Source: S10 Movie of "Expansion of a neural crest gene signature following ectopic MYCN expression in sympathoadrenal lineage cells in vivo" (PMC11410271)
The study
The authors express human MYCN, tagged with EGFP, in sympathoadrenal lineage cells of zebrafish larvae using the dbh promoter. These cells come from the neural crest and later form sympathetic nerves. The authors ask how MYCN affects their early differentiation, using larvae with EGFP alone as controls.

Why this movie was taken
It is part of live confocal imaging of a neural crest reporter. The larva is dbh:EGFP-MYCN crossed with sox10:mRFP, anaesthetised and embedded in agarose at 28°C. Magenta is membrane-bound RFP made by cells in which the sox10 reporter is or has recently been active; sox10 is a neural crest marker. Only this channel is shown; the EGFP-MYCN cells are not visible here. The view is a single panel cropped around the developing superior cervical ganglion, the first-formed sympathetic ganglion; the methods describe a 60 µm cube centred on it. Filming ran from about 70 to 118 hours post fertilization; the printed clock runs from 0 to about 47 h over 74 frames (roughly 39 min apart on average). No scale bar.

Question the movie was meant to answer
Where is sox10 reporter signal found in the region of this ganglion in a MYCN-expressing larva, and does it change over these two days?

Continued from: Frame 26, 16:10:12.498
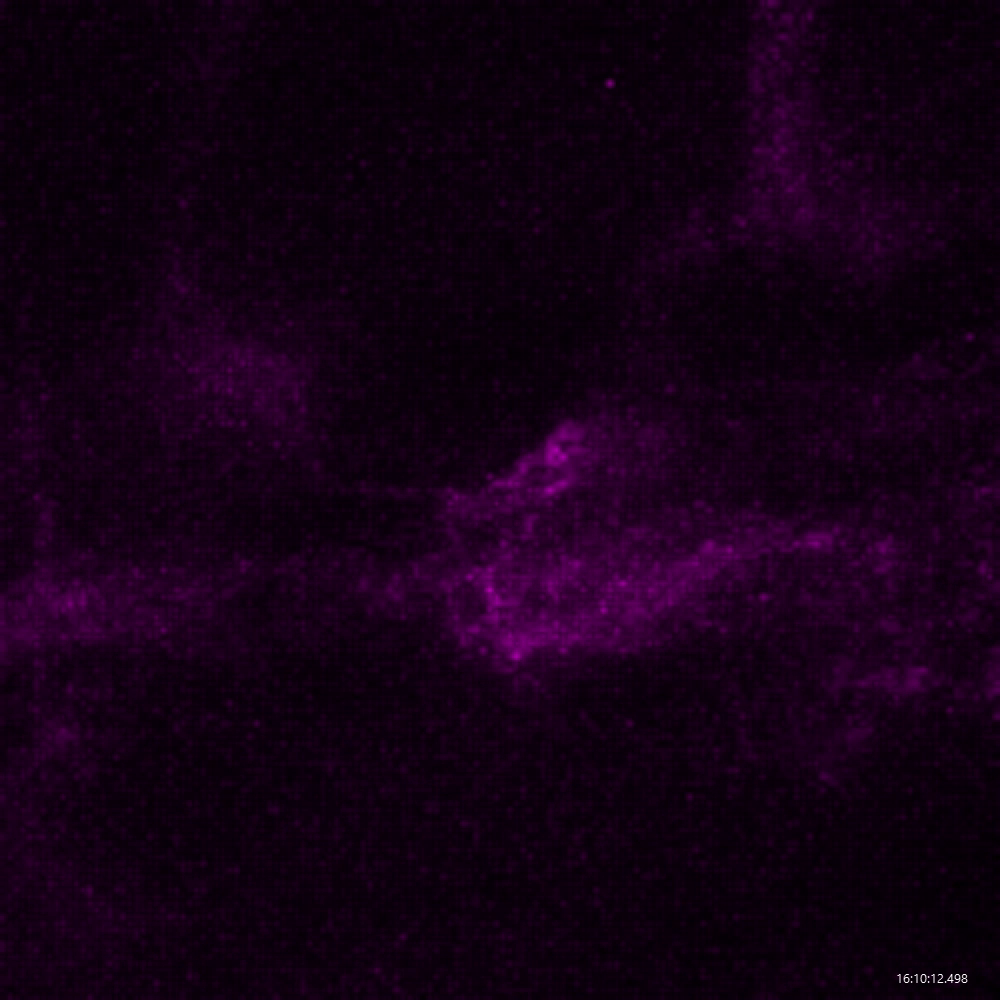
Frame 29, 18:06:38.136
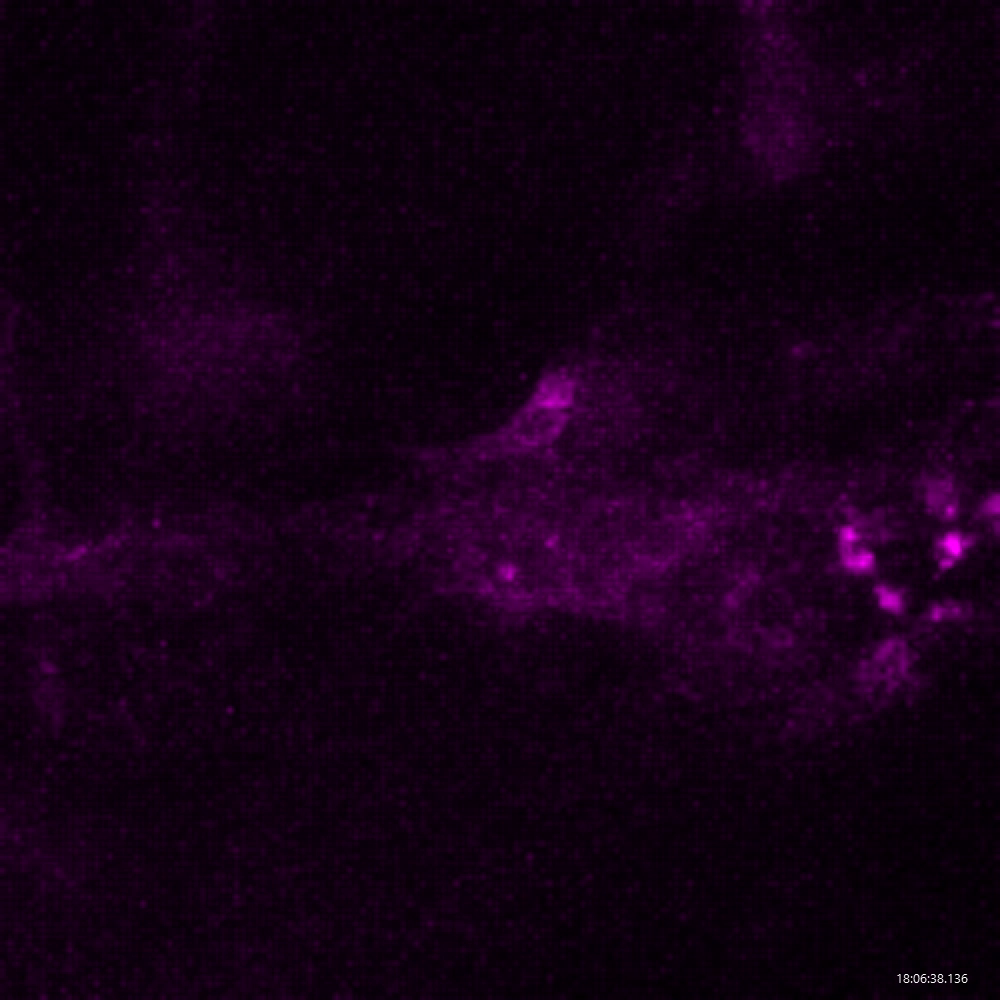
The separate sox10-reporter bodies caudal to the junction are approaching the meshwork while the nerves and ganglion only drift. They shift by about 4 µm in 39 minutes, against less than 1 µm for the ganglion, and three can be tentatively matched in roughly the same order, so the movement is coordinated. In the wider view they are beads of the ribbon continuous with the organ behind the ear, probably the pectoral fin, whose far end is drawing in toward the ganglion. Fin movement explains this better than a macrophage carrying debris or cells homing to the ganglion. None has joined the network.

The probable glial cell at the tract's foot passes from a grainy spindle to small loops, then to a rounded outline with a bright cap and a tapered tail. The returning outline around a dim interior supports a single cell; the bright cap could again be Golgi or endosomes, or membrane seen obliquely.

The meshwork dims while three or more EGFP-MYCN cells remain in a row along its lower side, so the ganglion cells have not left. Depth change or a gradual decline of their reporter are both possible. Its dim pocket is no longer clear, and its late bright spot is not evidence of a new cell.

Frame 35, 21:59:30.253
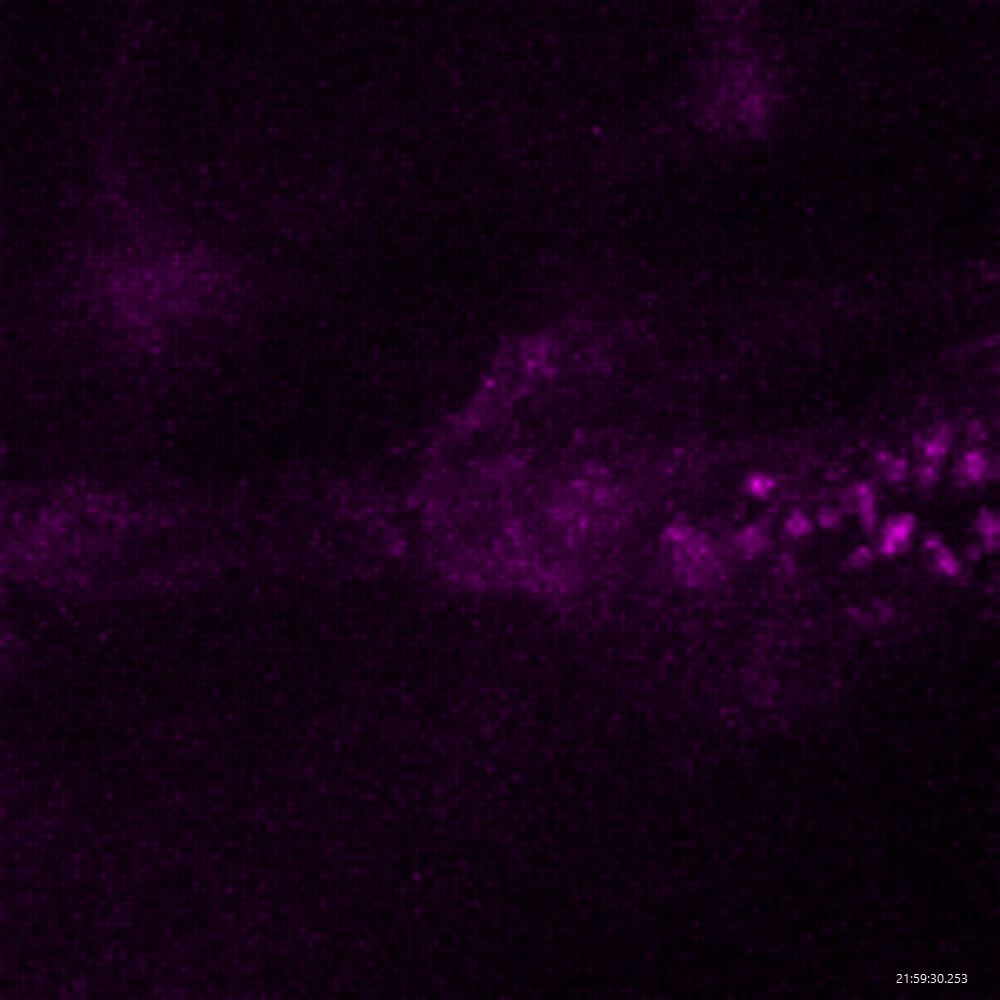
The separate sox10-reporter bodies keep advancing from the caudal side while the nerves and ganglion only drift. They move about 3 µm or more per 39 minutes, several times faster than the ganglion, first as a short chain, then as an oblique cluster, then as more than a dozen smaller bodies. In the wider view these are the round, labelled cells along both margins of the ribbon joined to the probable pectoral fin, whose tip now lies beside the ganglion. That favours a fin shifting across the field over pigment cells, phagocytes or apoptotic fragments. The leading diffuse body lies close to the meshwork in projection, but nothing is seen entering it.

Reporter over the EGFP-MYCN cells keeps falling: since about 8 h it has lost nearly half its strength, while their EGFP and the upper tract's reporter have each lost about a quarter to a third. This suggests a real decline of membrane RFP in the ganglion, as expected after sox10 shuts off, but unequal depth could contribute.

The probable glial cell at the tract's foot flattens into an oblique, grainy streak and loses its bright cap, so the cap was not a lasting Golgi or endosomal cluster in view. Its lower thread reappears midway, then fades, again favouring focus over true extension.

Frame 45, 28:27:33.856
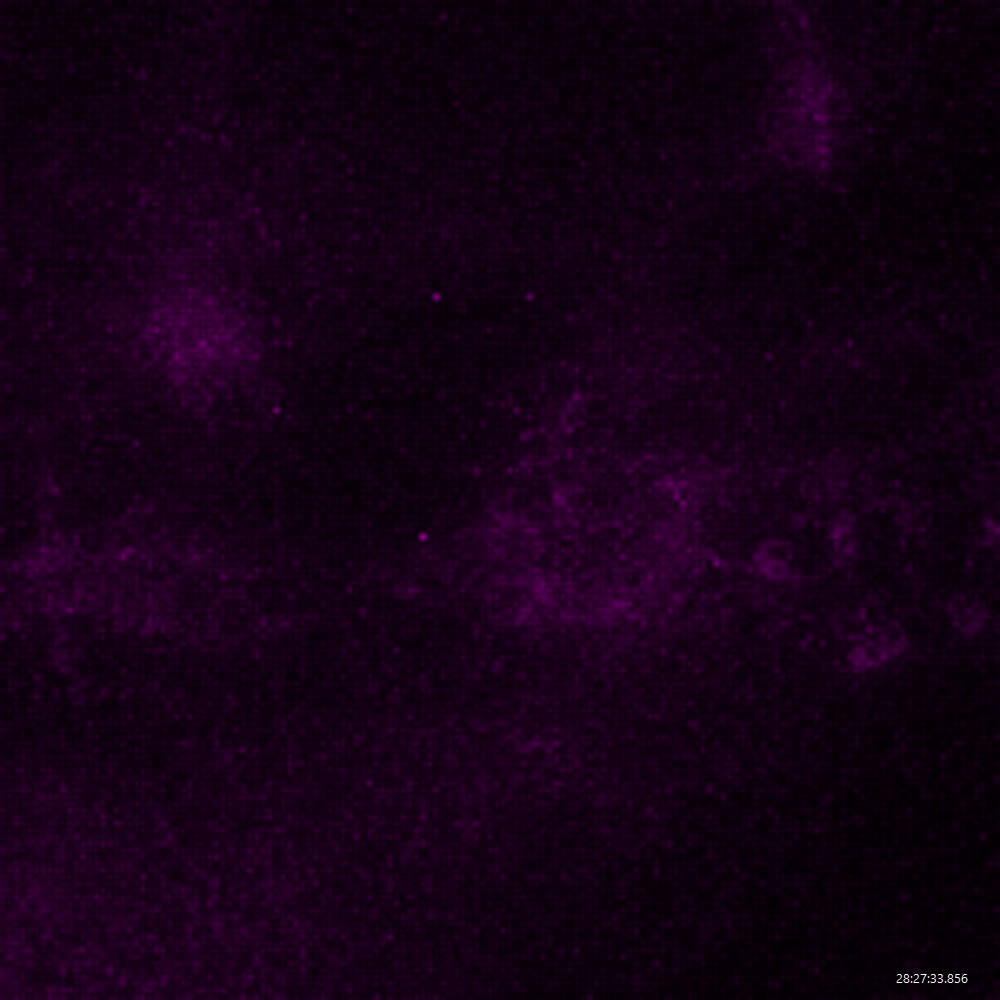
The sox10-reporter bodies caudal to the junction now look more like small cells. Several show labelled membrane around a dim interior, which weakens the idea of apoptotic fragments and suits cells of the probable pectoral fin. The cluster first thins to a few bodies around one intense spot. Most then disappear in a single step as the whole network jumps by about 11 µm. The larva does not move in the wider view and the beaded ribbon is still there, so the cropped volume was redrawn and excluded most of them; they neither died nor departed. Rounded bodies that remain then keep pace with the meshwork. A faint thread spans the narrow gap between them, but one appearance cannot establish contact or entry.

The meshwork persists, dim and grainy, with EGFP-MYCN cells clustered inside it and extending dorsally beyond it. Their reporter weakens by a further quarter over this interval, while their EGFP falls only about a tenth, so reporter is probably declining in the ganglion, though bleaching and depth remain possible. The streak at the thicker tract's foot dissolves at the jump and returns as broken membrane outlines, so my single glial cell can no longer be identified.

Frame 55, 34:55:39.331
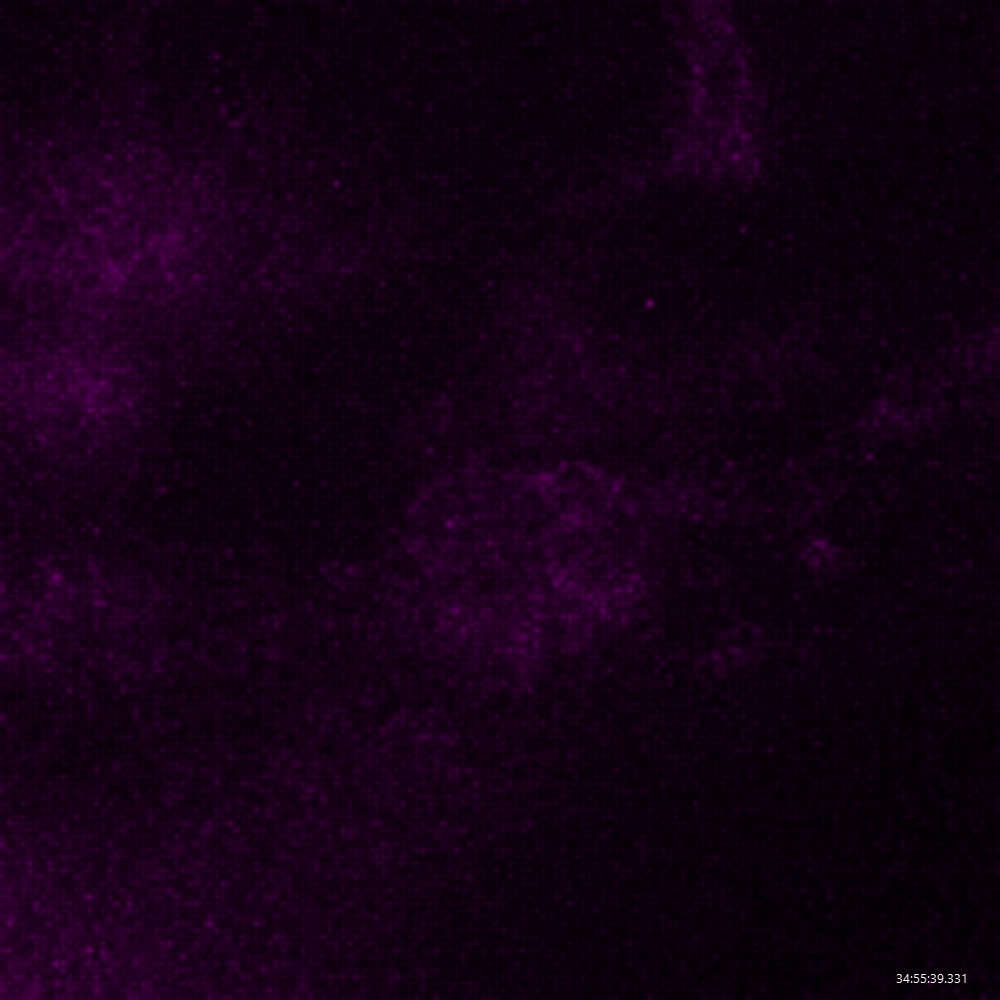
The sox10-reporter cells of the meshwork now form a compact, rounded body about 19 µm across, and its curved edge lasts over several hours while the nerve-lining network drifts. Labelled membranes border this edge and divide its interior, most clearly midway through. EGFP-MYCN cells lie both inside the body and along its border, so the membranes may belong to the MYCN cells as well as to glia or their precursors around them; a simple shell of glia around reporter-low cells is not shown. Dorsally, EGFP-MYCN cells extend well beyond the body with little reporter around them. Reporter over the MYCN cells fluctuates but hardly changes over this interval.

The small bodies caudal to the junction, probably fin cells, thin out to a few faint remnants as the fin's beaded tip draws away in the wider view. The body I had followed toward the meshwork blurs into a brief extension of its edge and is then lost, so neither contact nor entry is supported.

The tract above ends the interval with two labelled edges around a dim core, as expected if glia wrap a nerve. A diffuse second patch emerges gradually on the rostral side of the meshwork, probably deeper labelled tissue rather than arriving cells.

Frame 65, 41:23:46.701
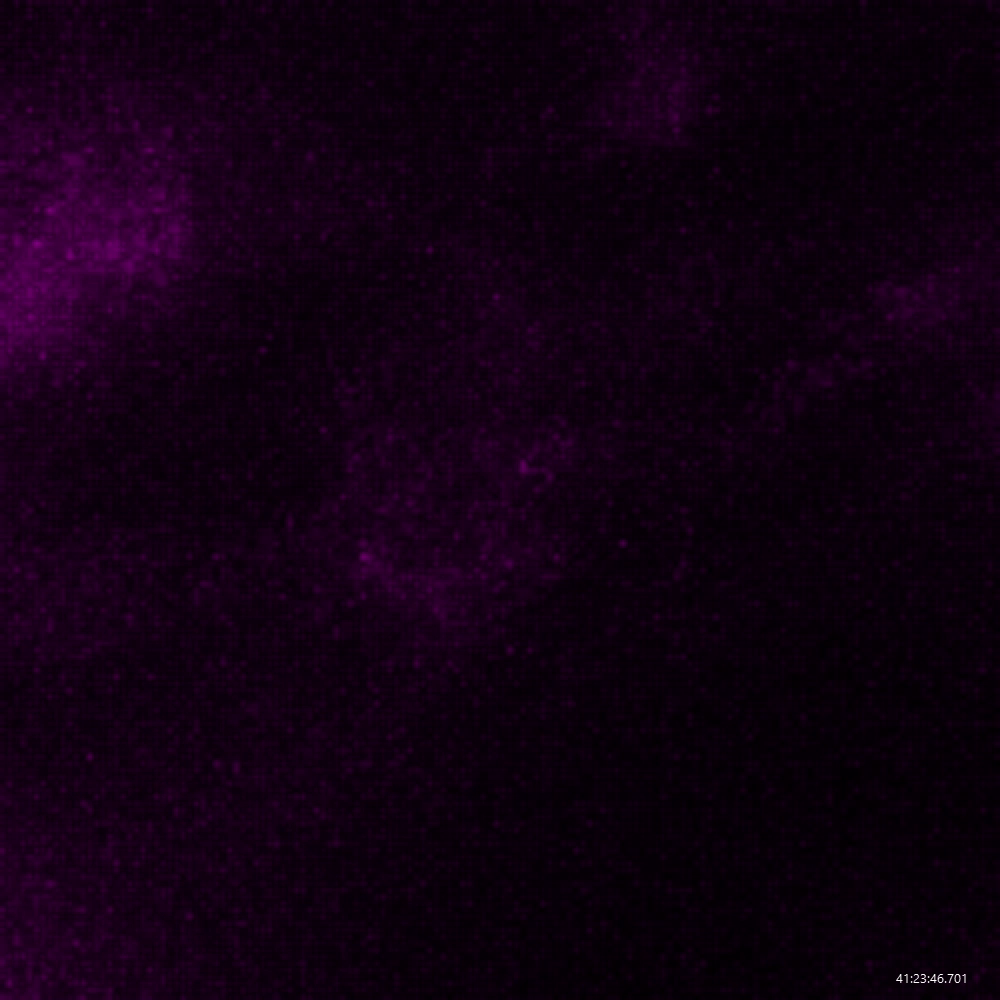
The sox10-reporter membranes keep bordering the rounded meshwork, most clearly as a weak ring about two-thirds through the interval. The interior is not empty: on average it is about as bright as the rim, and EGFP-MYCN cells occupy both, with reporter-only membrane on the body's rostral side. Glia, perhaps future satellite cells, could form that rostral part, while the rest may be membranes of MYCN cells themselves. By the end only parts of the rim stand out, and the tract's two edges have blurred together. Reporter over the MYCN cells falls by about a quarter and their EGFP by about a seventh. Meanwhile the diffuse patches on the rostral side merge and brighten by half, so uniform bleaching cannot explain the changes. Tilt or a depth change is likelier, but gradual loss of reporter from the meshwork remains possible.

A fine, beaded strand repeatedly links the meshwork's upper edge with labelled membrane on its caudal side, probably glia along a nerve rather than new outgrowth. One remnant fin body only drifts along with the meshwork before disappearing; no entry is seen. The merging patch does not share the network's drift, which fits tissue at another depth, though expansion is possible.

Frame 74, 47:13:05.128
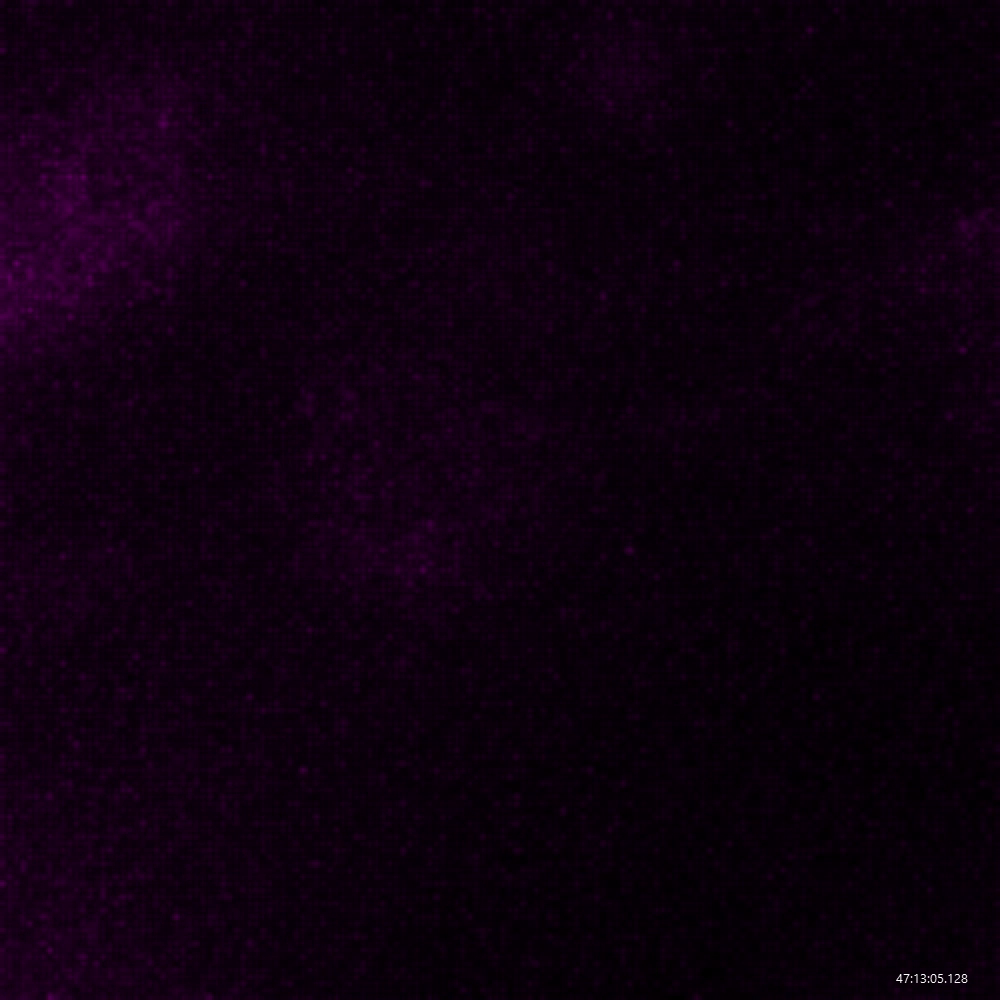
The ganglion's sox10 reporter fades into a grainy haze with a weak patch along its lower side. Parts of a border can be made out early in the interval, but no clear ring, and the cells' arrangement can soon no longer be read. EGFP-MYCN cells are still there in the EGFP channel, so the ganglion has not left; some dim reporter overlaps them, mostly along the lower side.

Meshwork, tract and rostral patch all lose a little over a third of their reporter in these six hours, and EGFP in the MYCN cells falls by about two-fifths. A loss shared by two fluorophores and several tissues points to greater depth, scattering or bleaching, so the meshwork's final fading is not evidence that sox10 has switched off there. The patch also moves with the meshwork, first one way and then partly back, which weakens my earlier claim that it drifts independently.

Over two days, sox10-reporter membrane overlaps the MYCN cells and persists in and around the ganglion with no demonstrated entry or exit, but its signal over them declines, over the first day faster than their EGFP. Without matched control measurements this cannot be called an effect of MYCN.

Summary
Neural crest cells express sox10, then lose it as they become noradrenergic neuroblasts, while crest-derived glia mostly keep it; stable membrane RFP can outlast transcription in both. At 0 h, labelled cells line two tracts, probably nerves with glia, and a longitudinal band with a meshwork at the thicker tract's foot. The EGFP channel of the same recording shows that band and meshwork are mainly the ganglion: EGFP-MYCN cells overlap 84–94% of their reporter signal over the first 22 h. Between about 8 and 14 h the band empties between the tracts, leaving a rostral group and a compact caudal mass. At the tract's foot, membranes resolve into a fork, loops and perhaps one EGFP-negative spindle cell, lost by about 24–28 h. Separate bodies caudal to the ganglion from about 7–8 h are probably pectoral fin cells. From about 28 to 43 h the meshwork is a rounded body about 19 µm across; by 47 h it is a faint haze. Re-cropping and repositioning at about 7, 16 and 24 h cause the large jumps.

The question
Sox10 reporter lies along the presumed nerves and within and around the ganglion, largely overlapping the EGFP-MYCN cells. Part of it is therefore probably on those cells' own membranes, though glia above or below them cannot be separated in projection. It does change: reporter over the MYCN cells falls by more than half in the first 22 h, while their EGFP falls about a tenth. This suggests real reporter decline, but bleaching and depth may contribute. After about 41 h reporter in ganglion, tract and other tissue fades together with EGFP, so the last loss is probably optical. A block hides the junction at 2:35. The control larva also shows weak, fading reporter at its ganglion, but its display is scaled differently, so levels cannot be compared and no effect of MYCN is shown.

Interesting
1. The elongated ganglion divides and condenses (about 8–14 h): reporter in the gap drops from about 60% to 15–25% of the meshwork's, and EGFP-MYCN cells show the same gap. Confidence is high. Wild-type larvae also form two ganglia in an hourglass shape (PMC3675015) and the control larva has a similar rostral group, so MYCN need not cause it. Cell tracking in several MYCN and control larvae would test whether MYCN alters its timing.

2. Separate bodies move toward the meshwork several times faster than the ganglion drifts (about 10–22 h). The wider view shows them as beads of a ribbon joined to the organ behind the ear, so they are probably pectoral fin cells moving with the fin, not cells joining the ganglion. Confidence is high for the ribbon, moderate for fin identity. A cartilage reporter would settle it.

3. At about 37–39 h the rounded meshwork shows a weak ring, but EGFP-MYCN cells lie in its core and rim. It could be the MYCN cells' own membranes, with satellite glia mainly on its rostral side. Confidence is low. Two-channel, fine z-sections with a glial marker, plus sox10 and phox2b in situ hybridisation, would separate these.

